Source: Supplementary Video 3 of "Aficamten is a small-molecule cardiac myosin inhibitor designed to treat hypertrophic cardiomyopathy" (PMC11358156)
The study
The authors characterise how aficamten, a compound developed with hypertrophic cardiomyopathy in mind, acts on cardiac myosin, using purified proteins, a crystal structure, heart muscle cells and animals.

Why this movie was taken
It is one of four in vitro motility movies (control with 2% DMSO, then 1, 10 and 100 µM aficamten); this one is 10 µM, also with 2% DMSO. There are no cells. A coverslip is coated with bovine cardiac heavy meromyosin (HMM, a two-headed myosin fragment), which is not labelled. The bright lines are actin filaments stabilised and labelled with phalloidin-Atto488, shown in grey. The solution contains 2 mM ATP with a regenerating mix and 0.3% methylcellulose. Single panel, TIRF microscopy, 100x objective, one frame per second for 1 min (printed clock 0 to 60 s). Scale bar 10 µm.

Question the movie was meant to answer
At this concentration of aficamten, how do the actin filaments behave on the myosin-coated surface: do they attach, do they move, and if so how fast?

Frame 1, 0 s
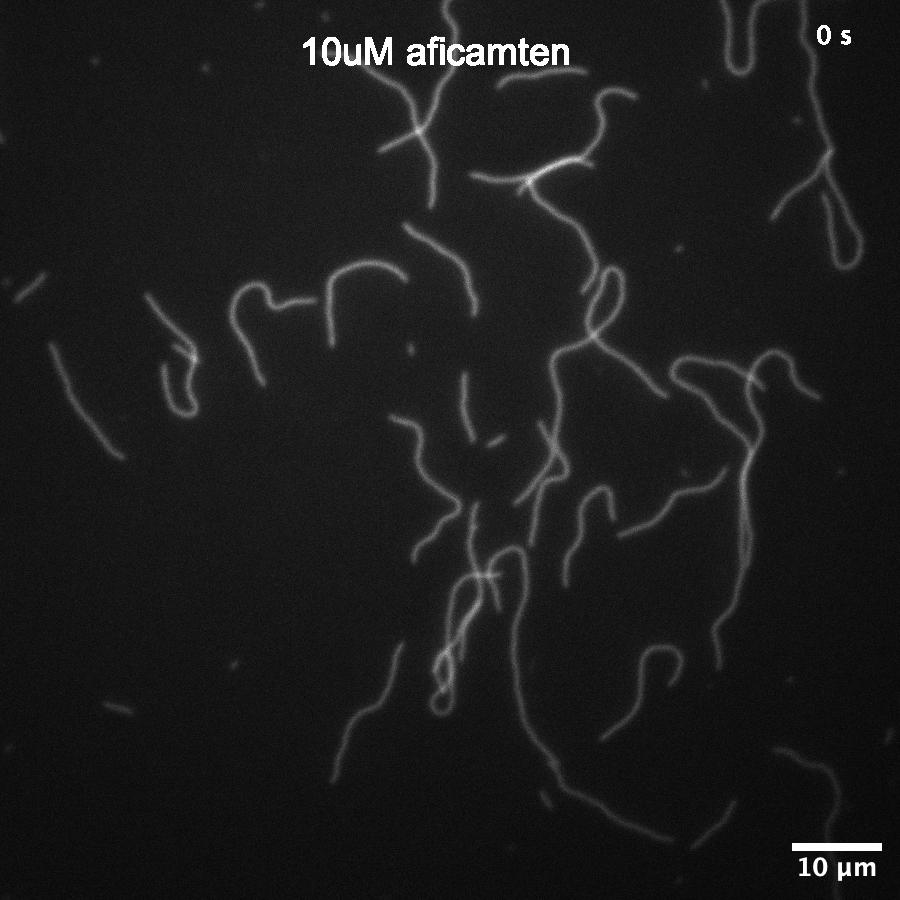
The system is a stripped-down version of cardiac contraction: unlabelled bovine cardiac HMM carpets the glass, and phalloidin-Atto488 actin filaments lie on top, fuelled by 2 mM ATP. Normally each myosin head hydrolyses ATP, binds actin weakly, then releases phosphate as it binds strongly and swings its lever arm. ADP release and new ATP binding then free it. Because the heads are fixed, their strokes push actin along with its pointed end leading. Other work indicates that aficamten slows phosphate release, which should leave fewer heads in force-producing states. The movie asks whether the heads remaining at 10 µM can still drive sliding, and how fast.

At 0 s many filaments, from about a micrometre to tens of micrometres long, lie close to the surface and are sharp along their length. Several hold hairpins and loops with bends only 1–2 µm in radius, tight for actin, whose persistence length is roughly 10–20 µm. Something probably constrains them at many points: attached heads, or methylcellulose, which crowds filaments down and limits sideways diffusion. Retention alone therefore does not prove strong myosin binding. Winding shapes could reflect earlier sliding or simply how the filaments landed, so one frame cannot give motion or speed.

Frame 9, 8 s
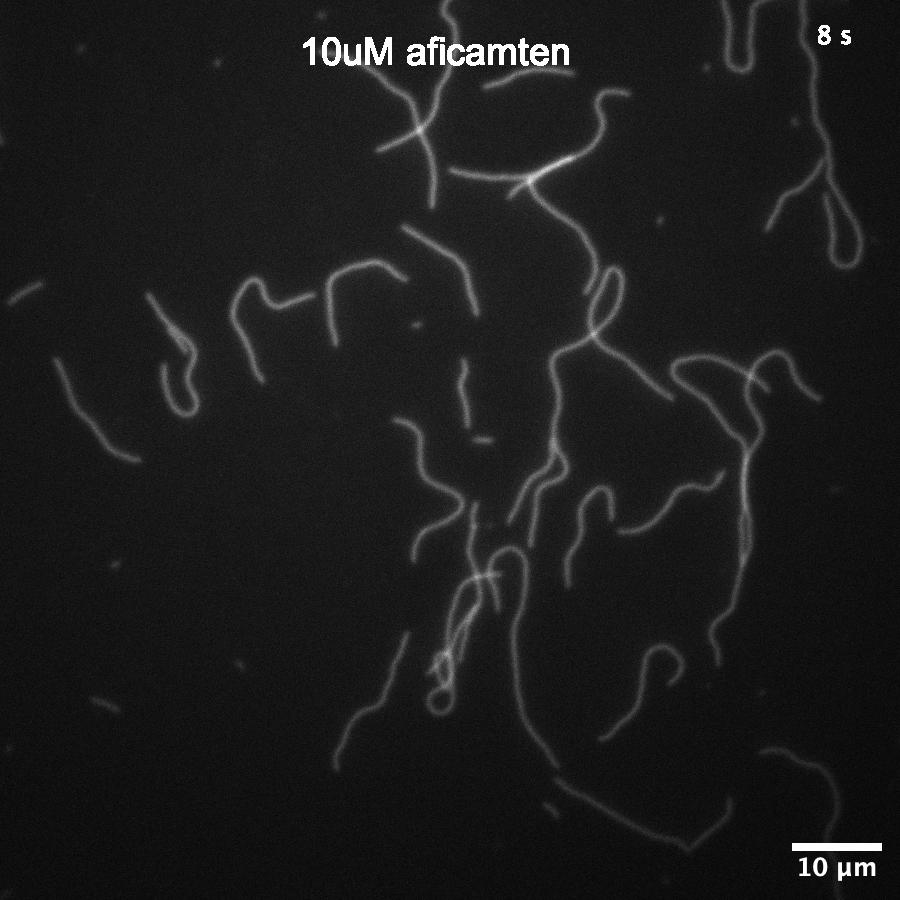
At 10 µM aficamten the filaments stay on the HMM surface but most make little net progress. Most long filaments keep their loops and hairpins, with ends shifting well under a micrometre, far less than sustained cardiac sliding would give over 8 s. A few move lengthwise by about 1.5–2.5 µm (roughly 0.2–0.3 µm/s). The brightest overlap is two filaments lying side by side: one about 14 µm long advances its front by about 2.3 µm while its rear end draws into the overlap; the other, longer one moves about 1 µm the same way. A filament about 10 µm long nearby slides about 1.5 µm in the first 5 s, then pauses. Another filament slides away from the tip of a long one, opening a gap, and its front closes a 2 µm gap to meet a short filament at a sharp corner, so both contacts are between separate filaments.

The steady advance could reflect a few remaining power strokes, but thermal reptation between methylcellulose and glass could also produce lengthwise shifts. Contours flex sideways and a tiny filament pivots, which argues against dense, rigor-like binding and fits sparse or brief head attachments. This interval cannot separate residual motor drive from diffusion; persistent direction in the same filaments would favour drive.

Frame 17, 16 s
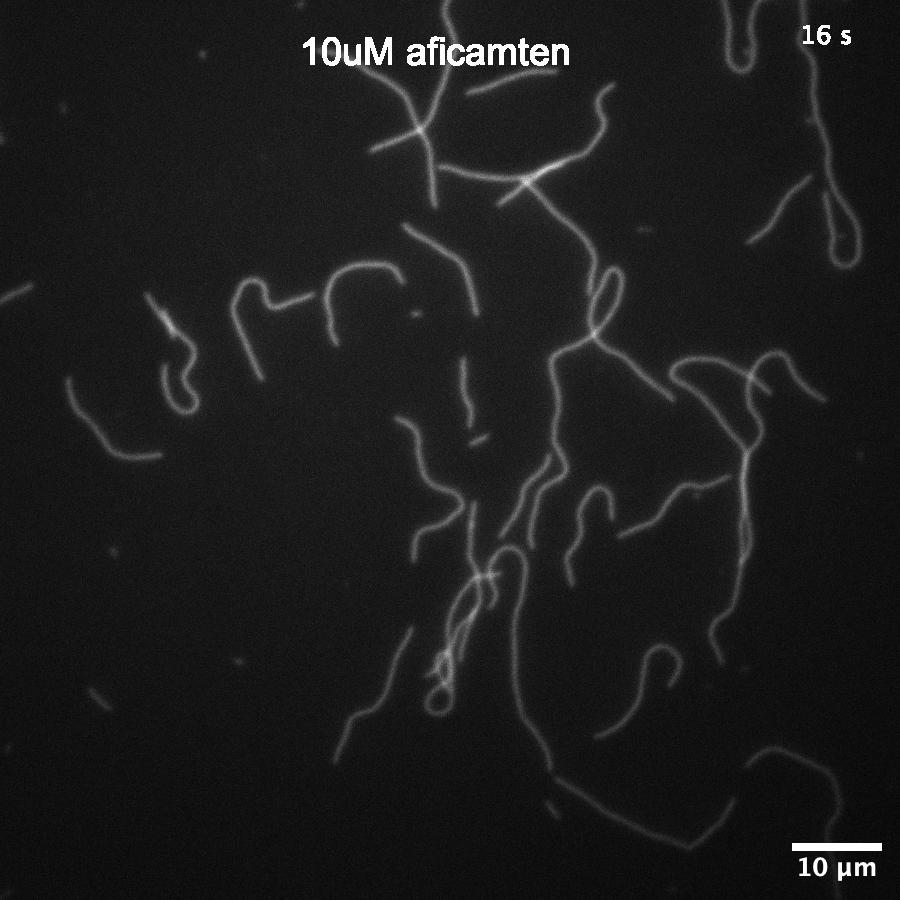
Most long actin filaments on the HMM surface remain stalled, with their loops and hairpins still in place, while a minority from about 7 to 20 µm long creep lengthwise. Several travel by about 1.5–2.5 µm or a little more in 8 s (0.2–0.35 µm/s), both ends together where both can be seen, so these filaments slide along their own axes rather than merely flexing. Two draw clear of longer neighbours, confirming that they were separate filaments and not branches. They head in different directions while neighbours stay put, which rules out flow or stage drift.

Some shifts build up gradually in one direction, as a few remaining power strokes could produce. Drag rises with length, so thermal reptation should favour short filaments, whereas myosin drive should work at least as well on long ones, which meet more heads. The movers include long filaments, among them both partners in the bright overlap and a bent one of about 15 µm, and these keep the direction they had before 8 s. That leans toward sporadic strokes, probably working against heads that act as tethers, although 16 s is too short to exclude diffusion. The tiniest filaments still pivot and wander about a micrometre without leaving the surface, consistent with loose retention.

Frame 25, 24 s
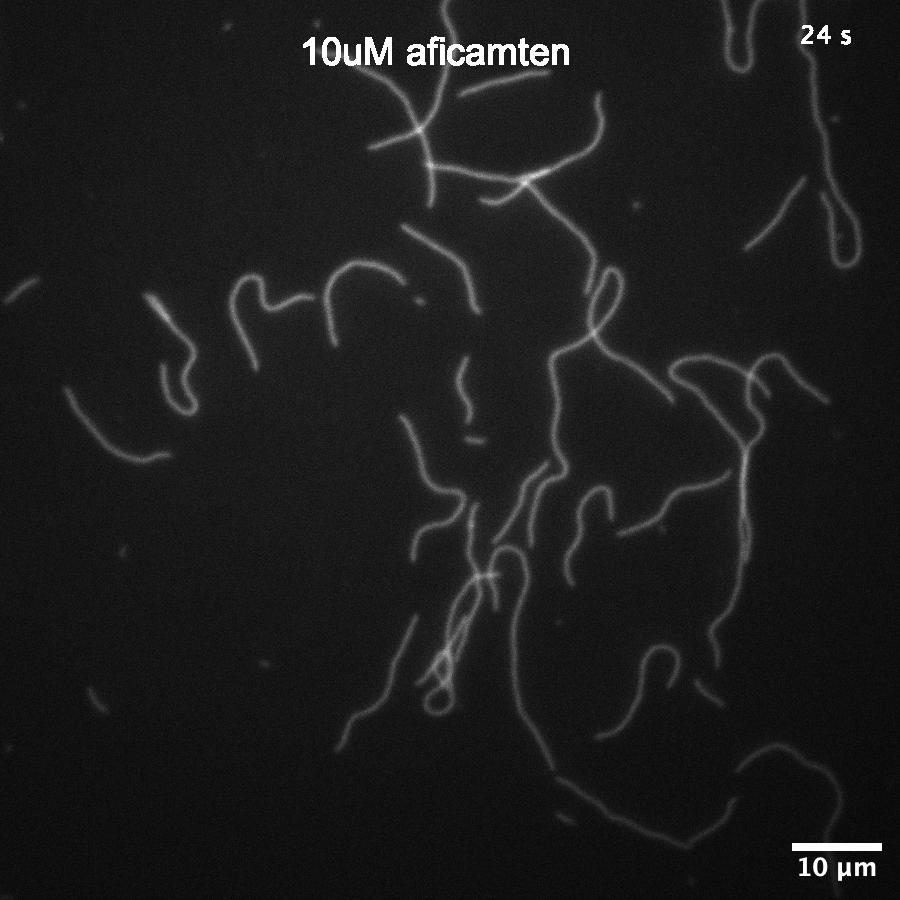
At 10 µM aficamten the HMM surface still captures actin but slides it only slowly and unevenly. A filament about 4 µm long appears beside a hooked one at 23 s, probably settling from solution, so the surface can still take up actin, though methylcellulose could hold it there without strong myosin binding.

The two filaments of the bright overlap keep moving, each in its own way. The 14 µm one advances its front by about 1.5 µm until it crosses a neighbour; most of that is over by about 21 s, a fitful motion that fits sparse strokes opposed by tethering heads or by the crossing itself. Its partner of about 20 µm draws its rear end about 2 µm round the bend at a steadier 0.25 µm/s while its front curls out beyond the overlap. Such long filaments should diffuse lengthwise only slowly, although thermal reptation over this distance remains possible. A few others glide 1–1.5 µm with both ends moving together (about 0.1–0.2 µm/s).

Most large loops and hairpins persist, and a tiny filament merely pivots. Weak, intermittent drive is plausible, but sustained propulsion is not evident for most filaments.

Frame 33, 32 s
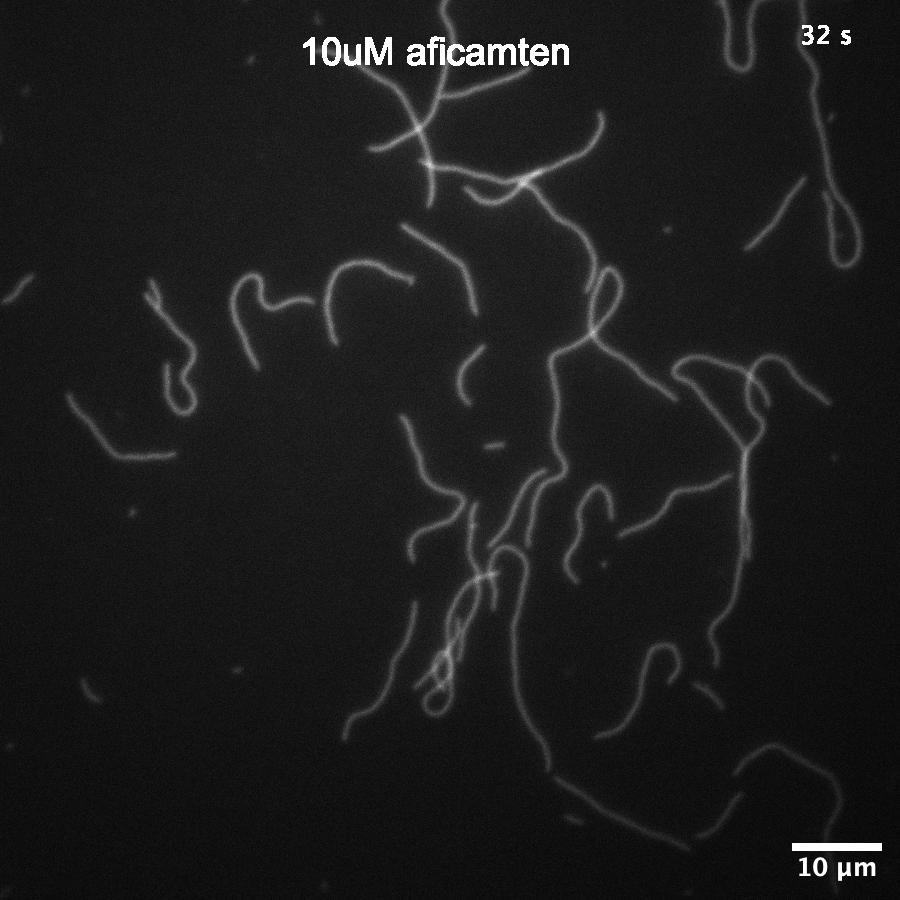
The case for weak myosin drive grows stronger. In the bright overlap the filament of about 20 µm keeps threading the same way: its rear end draws in about 2 µm and its front extends by a similar amount in a growing curve, roughly 0.25 µm/s. Thermal reptation would reverse freely, so continued direction in so long a filament favours residual power strokes, though one filament is not proof. Its 14 µm partner has slowed and gains under 1 µm past the neighbour it crossed. Two filaments on the same patch of HMM thus differ, so drive and resistance probably vary with the few heads each one meets.

Several shorter filaments glide 1.5–2 µm end to end (about 0.2–0.25 µm/s), in different directions, and the 10 µm one meets a neighbour. Most loops and hairpins stay stalled.

At the sharp corner a gap of over 1 µm opens again between two filaments whose ends had only come together within the first 8 s; they part, and nothing here points to severing. The filament that landed at 23 s stays on the surface. Beside a different hooked filament, a short companion present since the start splays its end outward, so it is loosely held.

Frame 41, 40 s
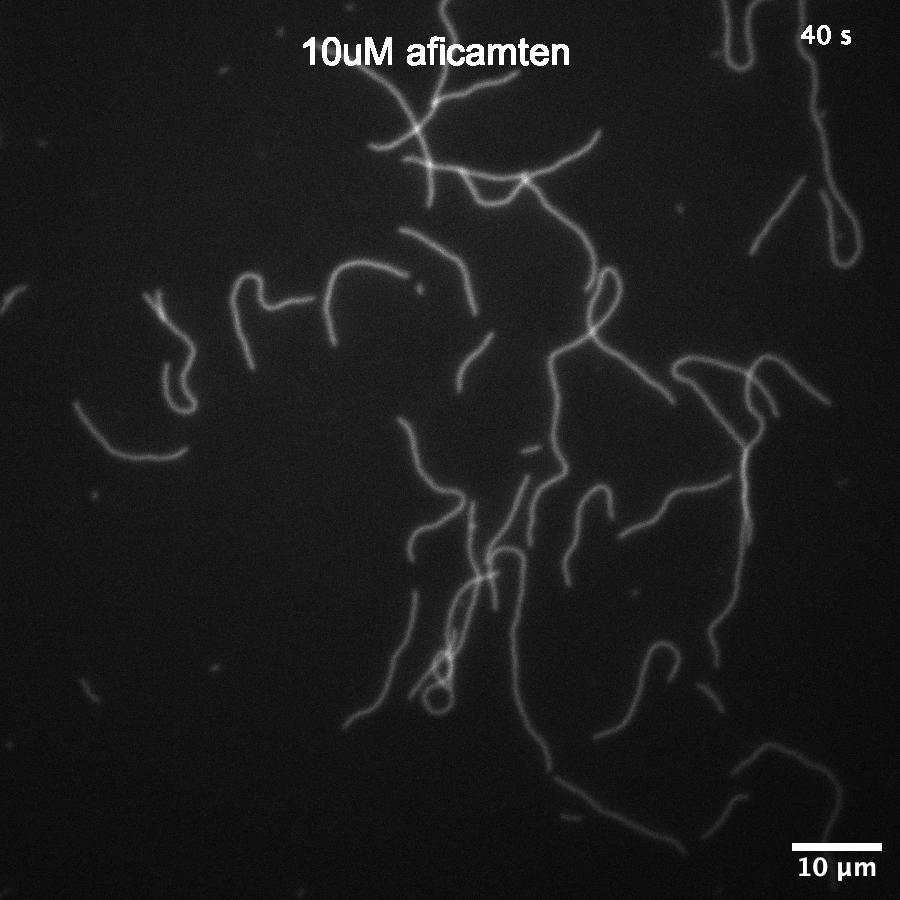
Residual myosin drive is now the better explanation for the moving minority, although much of the actin stays stalled. In the bright overlap the filament of about 20 µm continues in the same direction, its front and rear both advancing about 2 µm (roughly 0.25 µm/s), so it moves as a unit along its contour and has not visibly reversed. Its 14 µm partner, nearly stopped before, resumes in its earlier direction and pushes its front about 2 µm further past the neighbour it crossed. Diffusion of such long filaments should be slower and reverse at random.

Several shorter filaments glide 1–2 µm in different directions. One filament only about 2 µm long travels about 4 µm fairly steadily (0.5 µm/s), though its low drag leaves diffusion possible; a tiny fragment nearby merely wanders. Large loops and hairpins persist. Probably too few heads reach force-producing states to pull every filament past its tethers, so drive is patchy rather than abolished.

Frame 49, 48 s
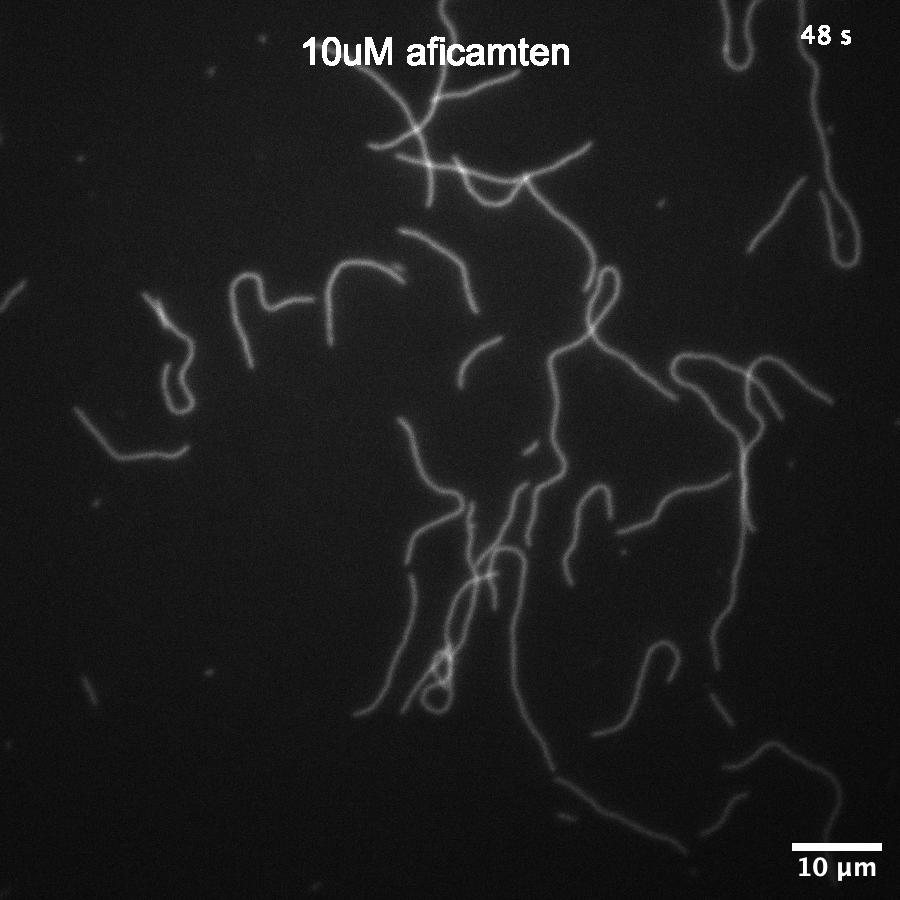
Residual myosin drive continues but stays slow and patchy, probably opposed by tethers. In the bright overlap the filament of about 20 µm still threads the same way, its front and rear both advancing about 1.3–1.5 µm (under 0.2 µm/s), a little slower than before. Its 14 µm partner gains only about 0.8 µm, and the 10 µm filament above them, which had been gliding, stops. Another long filament, in the paired strand, pulls its free end in by about 1.5 µm while its far end advances only about 0.6 µm, and the formerly straight stretch between becomes wavy. This could be compression, with active heads pushing actin toward heads that hold it, although thermal bending is not excluded.

A filament about 18 µm long glides end to end by nearly 2 µm (about 0.2 µm/s) toward a neighbour, and one about 4 µm long moves similarly elsewhere. In contrast, filaments of about 2 µm mostly pivot, and a tiny fragment drifts to the arched filament's end and stays beside it, probably by diffusion. Most loops and hairpins persist.

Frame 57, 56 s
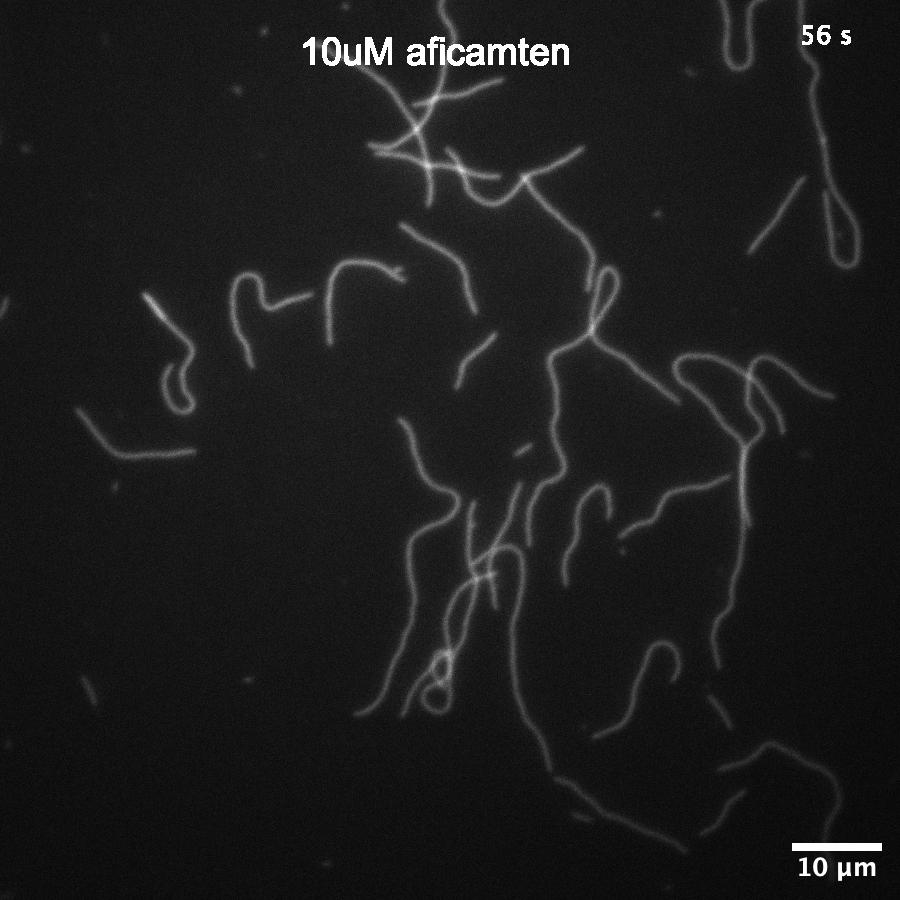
Sparse myosin drive persists at 10 µM aficamten, in the same minority-mover pattern. In the upper cluster the filament of about 14 µm, now nearly straight, slides 2.5 µm end to end (about 0.3 µm/s). Its rear pulls clear of the bright overlap's junction, confirming that it and its partner are separate filaments, and its front nears the tip of another. The filament of about 10 µm, stalled just before, moves about 2 µm in a similar direction, while the U-bent partner creeps 1–1.5 µm along its contour with its bend held in place. The filaments they cross stay put, so flow cannot explain this; coordinated ends fit a few power strokes better than diffusion.

Elsewhere most hairpins and loops hold. The short companion of the left-hand hooked filament swings back alongside it, and the tiny fragment beside the arched filament merely pivots, so both are loosely held. Two end-to-end filaments close a roughly 1 µm gap while their outer ends barely move, probably by flexing or local slip; this does not show that they joined.

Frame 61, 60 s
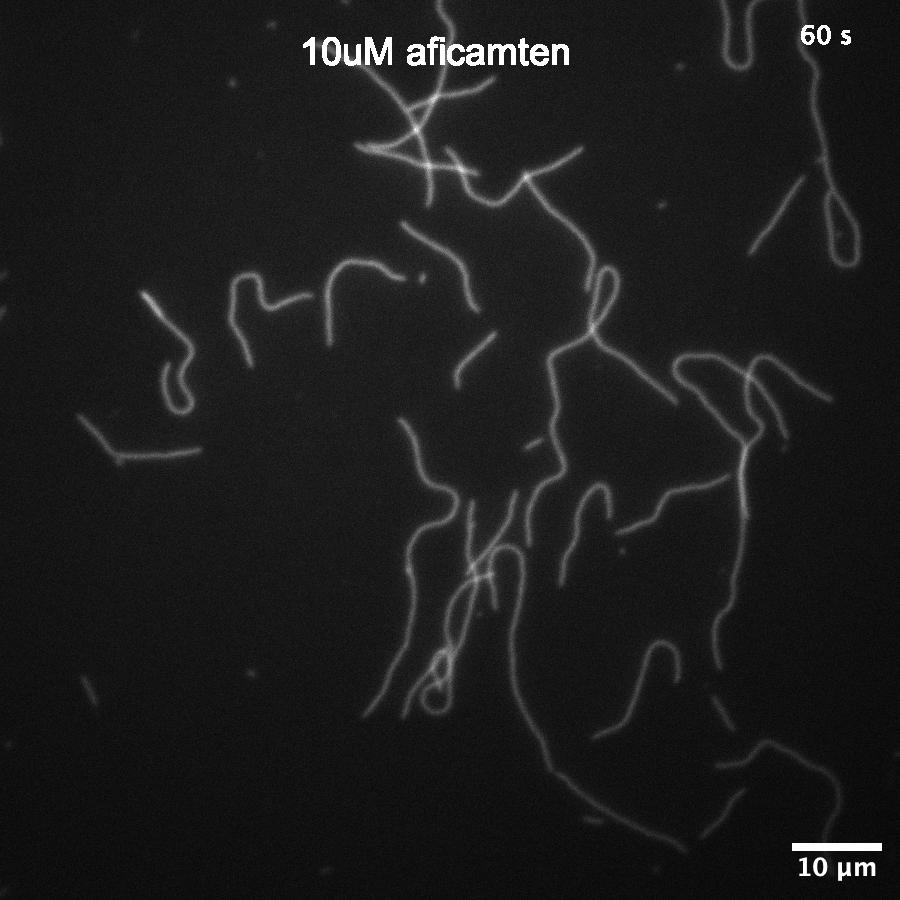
Residual myosin drive lasts to the end of the minute. In the upper cluster the nearly straight filament of about 14 µm slides steadily in the same direction, its rear end withdrawing about 2.3 µm in 4 s (roughly 0.6 µm/s, about twice its earlier mean). Its front now overlaps the tip it was nearing. Reptation should not keep so long a filament going one way, so active heads probably outpull its tethers. The 10 µm filament continues too, but more slowly (about 0.2–0.25 µm/s).

Most loops and hairpins stay stalled. The tiny fragment leaves the arched filament at about 59 s and drifts some 2 µm away, confirming loose contact rather than a branch. The two end-to-end filaments now touch, though joining is unproven.

At 10 µM aficamten, then, most actin stays near the surface and a minority slides, fitfully, at about 0.1–0.6 µm/s. This fits fewer force-producing heads, but quantifying inhibition needs the DMSO control.

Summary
Surface-fixed cardiac HMM heads hydrolyse ATP, bind actin and stroke, pushing filaments along their axes. Other work indicates that aficamten slows phosphate release and holds heads in a weakly binding, pre-stroke state (PMC12292775), which should leave fewer force-producing heads. At 10 µM, actin stayed at the surface from 0 to 60 s, and by eye roughly a dozen of some 30 longer filaments slid while the rest mostly stalled.

The bright overlap was two filaments. One, about 14 µm long, travelled about 13 µm in one direction, in bouts, and its rear cleared the overlap by 56 s. The other, about 20 µm, threaded roughly 11 µm along its contour more steadily, then paused in the last 4 s. A 10 µm filament also slid about 10 µm. Contacts formed and parted without any sign of severing or joining, and one filament of about 4 µm landed at 23 s and stayed.

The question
The filaments attach or are retained, and many move, but slowly and unevenly. Mean speeds of clear movers are about 0.1–0.2 µm/s over the minute, with bursts to about 0.6 µm/s; many others barely advance. Several filaments keep one direction, with both ends displaced and neighbours fixed, which makes myosin drive much likelier than diffusion or flow.

The paper's companion movies support this. Among filament ends that could be followed over 8 s, the fastest tenth moved at least 3.5 µm in DMSO, 4 µm at 1 µM and 1.5 µm here; the first two are probably underestimates, since fast ends are lost. At 100 µM the fastest tenth moved at least 1.25 µm, and no end followed for 40 s or more moved beyond 4 µm, against 8 of 27 here. So 10 µM slows sliding strongly but leaves some directed motion that 100 µM largely removes. Some long filaments are also stuck in DMSO, so a stalled filament alone does not show the drug acting. Attachment is only partly answered, since methylcellulose also holds actin down.

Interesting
1. Some filaments thread through bends that stay put: one turns a fixed corner near the left edge, and one in the paired strand passes about 5–6 µm through a persistent hairpin. Heads or crowding may define a track, so a stable loop need not mean a stalled filament. Fairly sure of the motion, unsure of the cause. Test with speckle-labelled actin, varying HMM density and methylcellulose.

2. Motion is intermittent. One filament in the upper right slides about 4 µm by 16 s and then nearly stops; the 10 µm filament slows after 32 s, stands still from 40 to 48 s and resumes. Inactive, tethering heads or chance shortages of active ones could do this, and stuck filaments in DMSO make some tethering heads plausible. Moderately sure; test with faster imaging and HMM cleared of ATP-insensitive heads.

3. Movers from about 7 to 20 µm show no clear trend of mean speed with length, while others of similar length stall. Local head state may matter more than head number. Tentative; test by tracking speed against length across doses.

